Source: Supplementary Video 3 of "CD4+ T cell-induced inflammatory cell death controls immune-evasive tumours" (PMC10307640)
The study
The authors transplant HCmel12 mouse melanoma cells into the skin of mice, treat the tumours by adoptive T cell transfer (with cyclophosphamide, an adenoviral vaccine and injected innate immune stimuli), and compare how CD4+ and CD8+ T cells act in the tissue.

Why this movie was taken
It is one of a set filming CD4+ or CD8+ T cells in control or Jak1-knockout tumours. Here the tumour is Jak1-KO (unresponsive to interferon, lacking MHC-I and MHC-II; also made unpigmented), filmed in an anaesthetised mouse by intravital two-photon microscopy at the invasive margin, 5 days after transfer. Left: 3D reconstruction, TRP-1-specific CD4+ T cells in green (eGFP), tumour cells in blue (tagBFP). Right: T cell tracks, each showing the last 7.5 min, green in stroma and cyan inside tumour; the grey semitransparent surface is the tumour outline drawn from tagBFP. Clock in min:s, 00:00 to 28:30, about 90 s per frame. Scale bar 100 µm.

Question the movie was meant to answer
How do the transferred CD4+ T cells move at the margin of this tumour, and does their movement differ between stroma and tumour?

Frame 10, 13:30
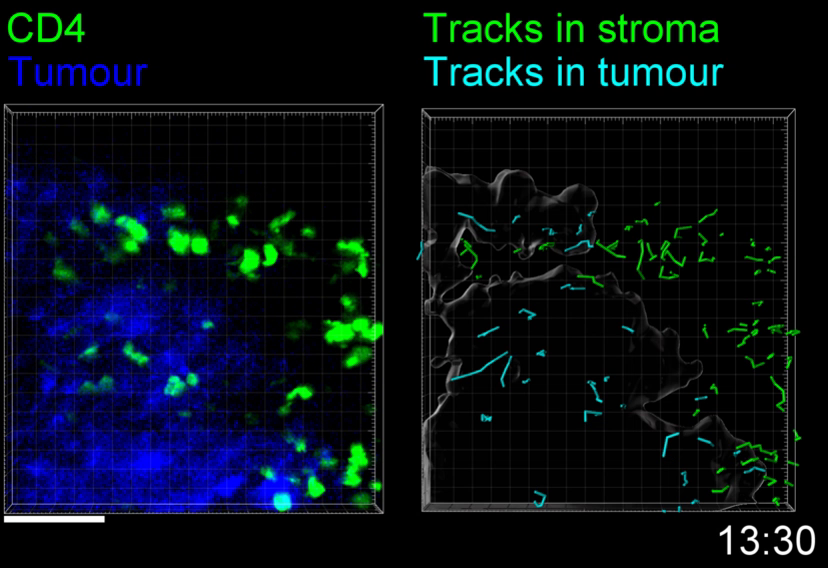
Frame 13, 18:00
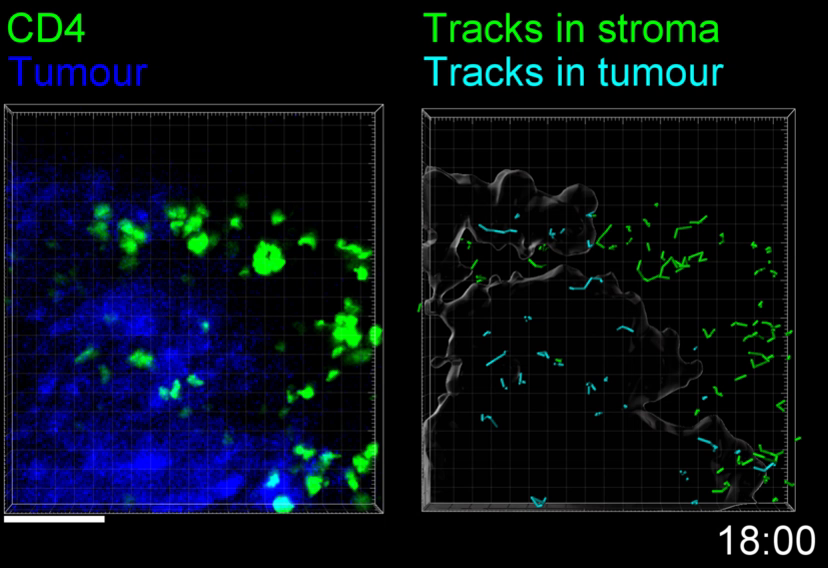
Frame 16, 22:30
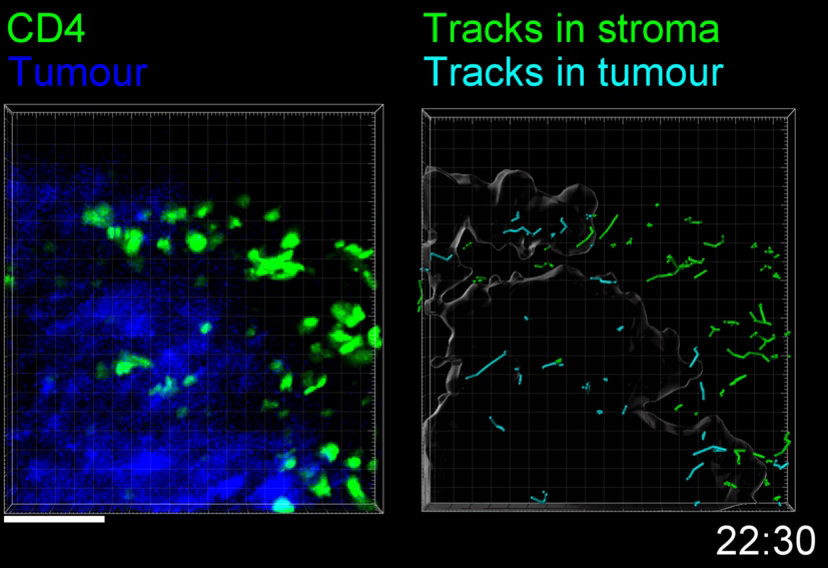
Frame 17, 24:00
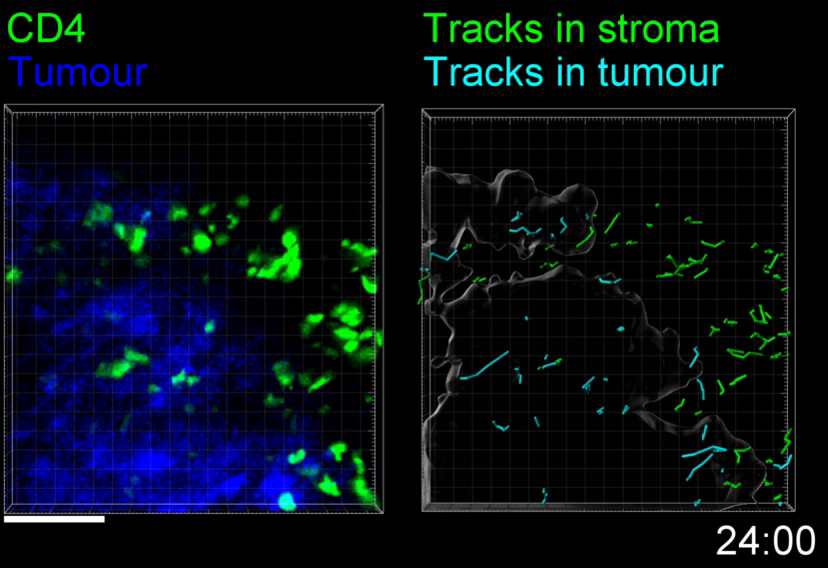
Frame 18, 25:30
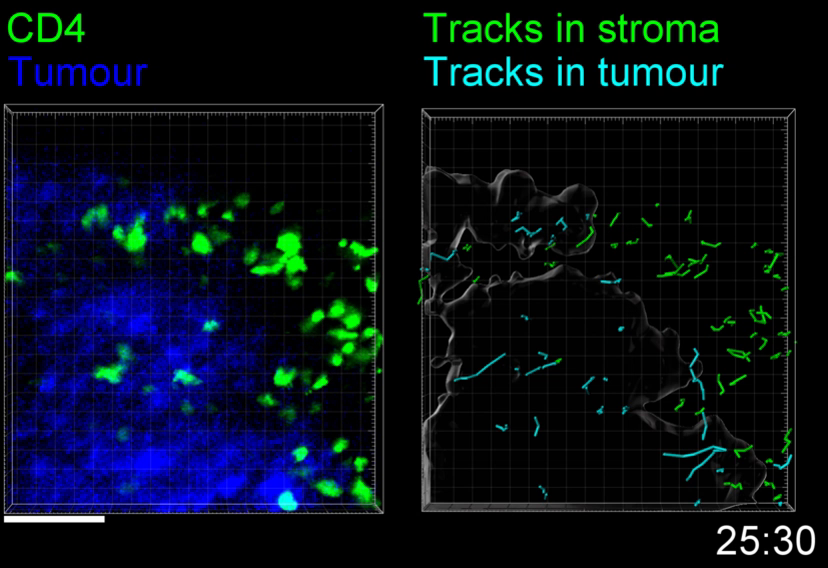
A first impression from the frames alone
A stromal CD4+ T cell group holds one site while passing through ring, chain, L-shape and compact core. Seen: two bodies at 13:30 merge, form a compact ring about 30 µm across with a dark centre at 16:30-18:00, open into a chain by 22:30, bend at 24:00, and contract to a core at 28:30 as cells detach. The place persists while the arrangement and membership change, which suggests a fixed attractor and not a chance crossing. Established: CD4+ T cells need MHC-II, which these tumour cells lack. Inference: an unlabelled host antigen-presenting cell carrying tumour antigen sits in the centre. A vessel, a fibre scaffold or crowding could look the same.

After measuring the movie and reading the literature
Loose T cell huddle at a tumour's edge
In one film, one group of helper T cells beside a melanoma bunches together, takes in a newcomer and slides sideways over about a quarter of an hour, but its striking "ring" is closed in only one clear frame, and nothing in the film can show what, if anything, holds the cells there.

What this film cannot do comes first: it has no depth, no antigen-presenting cell, vessel or collagen channel, and no MHC-II blockade. The cause of the gathering is therefore untested.

The first reader saw a stromal CD4+ T cell group hold one site while turning from ring to chain to L to core, and inferred a fixed attractor. The group is real, but it is one group in one movie. Two bodies at 13:30 join at 15:00, are about 33 µm across at 18:00, stretch to about 60 µm by 22:30, bend, and contract by 28:30. At least one cell arrives from the north-east. Neighbouring bodies stay put and all frames differ, so drift and repeated frames do not explain it.

Two parts fail. The ring is clearly closed in 1 of the 2 frames named: at 16:30 it is an edge notch, at 18:00 a hole of 9 to 31 µm² depending on threshold. Holes also occur in other masses, in 6 of 62 large components here and more often in two denser CD8+ movies; at a stricter threshold, however, they are commoner here (8 of 23), against a pure crowding account. The site is not held: the windowed centroid moves about 23 µm by 24:00, and the last core covers 39% of the 18:00 footprint, while 3 of 3 neighbours show no lasting shift. Nor does it begin at 13:30: a group stood there at 00:00, and the spot was nearly vacated at 07:30 before refilling.

Evidence for a local cue is weak but not nil. A disc there is well filled in 17 of 20 frames, and nearby steps lean inward (n=14), around a centre chosen because cells gathered there; at 18:00-28:30 the lean is gone (n=6). Arrest is undecided, because my segment measure misses stopped cells.

I favour a loose, shifting aggregate of motile cells whose outlines are shaped by overlap in a thick, clipped rendering (about 55%; overlap inferred). A host antigen-presenting cell may contribute (about 30%): the paper shows MHC-II-dependent contacts with CD11c+ cells, though in tumours other than Jak1-KO.

The paper already reports local CD4+ clustering at the Jak1-KO margin, and Fig. 2f prints this group, mirrored, apparently at 16:30, as a solid mass. CD4+/APC niches that form and dissolve in skin are known. Only the outline and displacement of one cluster are left: an ordinary example of the paper's theme.

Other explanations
1. Host MHC-II+ antigen-presenting cell(s) at or near the group: about 30% as a contributor, compatible with a shifting aggregate. For: the paper shows CD4+ cells with CD11c+ MHC-II+ cells at the margin and reduced contact after anti-MHC-II (Video 6). Inward lean at 15-50 µm over frames 10-20 is -1.35 px, as low as the lowest 2.5% of 1,774 random stromal centres. Against: 14 steps only, and the centre was chosen because a group formed there, so the test is circular; no inward lean at 13-20 (n=6). No APC label; nothing shows that the frame-13 gap holds a cell. An APC that moves is not excluded.
2. Fixed vessel or collagen scaffold: about 10%. For: elongated outlines at 15-17, an east-west row of stromal cells, and the return to roughly one area. Against: the mass keeps neither line nor place. Not testable: no such channel.
3. Drift, repeated frames or focus as the whole cause: under 5%. Neighbours stay put; every frame differs. Green declines over the movie while the group's windowed area rises. A focus change cannot be fully excluded from a projection.
4. Homotypic chemokine swarming: under 5%. No progressive inflow found, on few steps.

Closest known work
Nearest: PMC10307640 (source, opened): same cells, same field, same clustering and proposed APC partner. Left as new: only the frame-by-frame outline and displacement of one cluster, n=1.
PMC12759086 (opened, keyword passages): MHC-II+/CXCL10+ clusters that gather CD4+ T cells in mouse ear dermis and dissolve; labelled APCs, but over days, in immunised skin, no tumour.
PMC7669268 (opened, keyword passages): CD8+ T cell swarming by CCL3/CCL4 at tumour masses; different cell type, progressive recruitment.
Openings only, not read: PMC4866325 (skin CD4+ memory T cell clusters with APCs around hair follicles), PMC12882814 (perivascular CCR7+ DC clusters in tumours), PMC3995058 (review: host APCs present antigen of MHC-II-negative tumours to CD4+ cells).
PMC9218982 (Prizant et al.) could not be opened.

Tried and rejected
Registration on raw blue locked on to the grid; on filtered blue it stays grid-biased, so 3 neighbouring bodies were used. The first track overlay was a few px low and was corrected. Inward-motion test: circular, weak evidence only. Segment length as a test of arrest: rejected, because short steps are dropped. Direction coherence low (R 0.29, n=8): no support for a directed stream. CD8+ hole counts: confounded by density (covered fraction 0.12-0.14 versus 0.05) and reversed at threshold 200, so they show only that holes are not special to this site or cell type. Members inside the mass could not be counted because green is clipped.

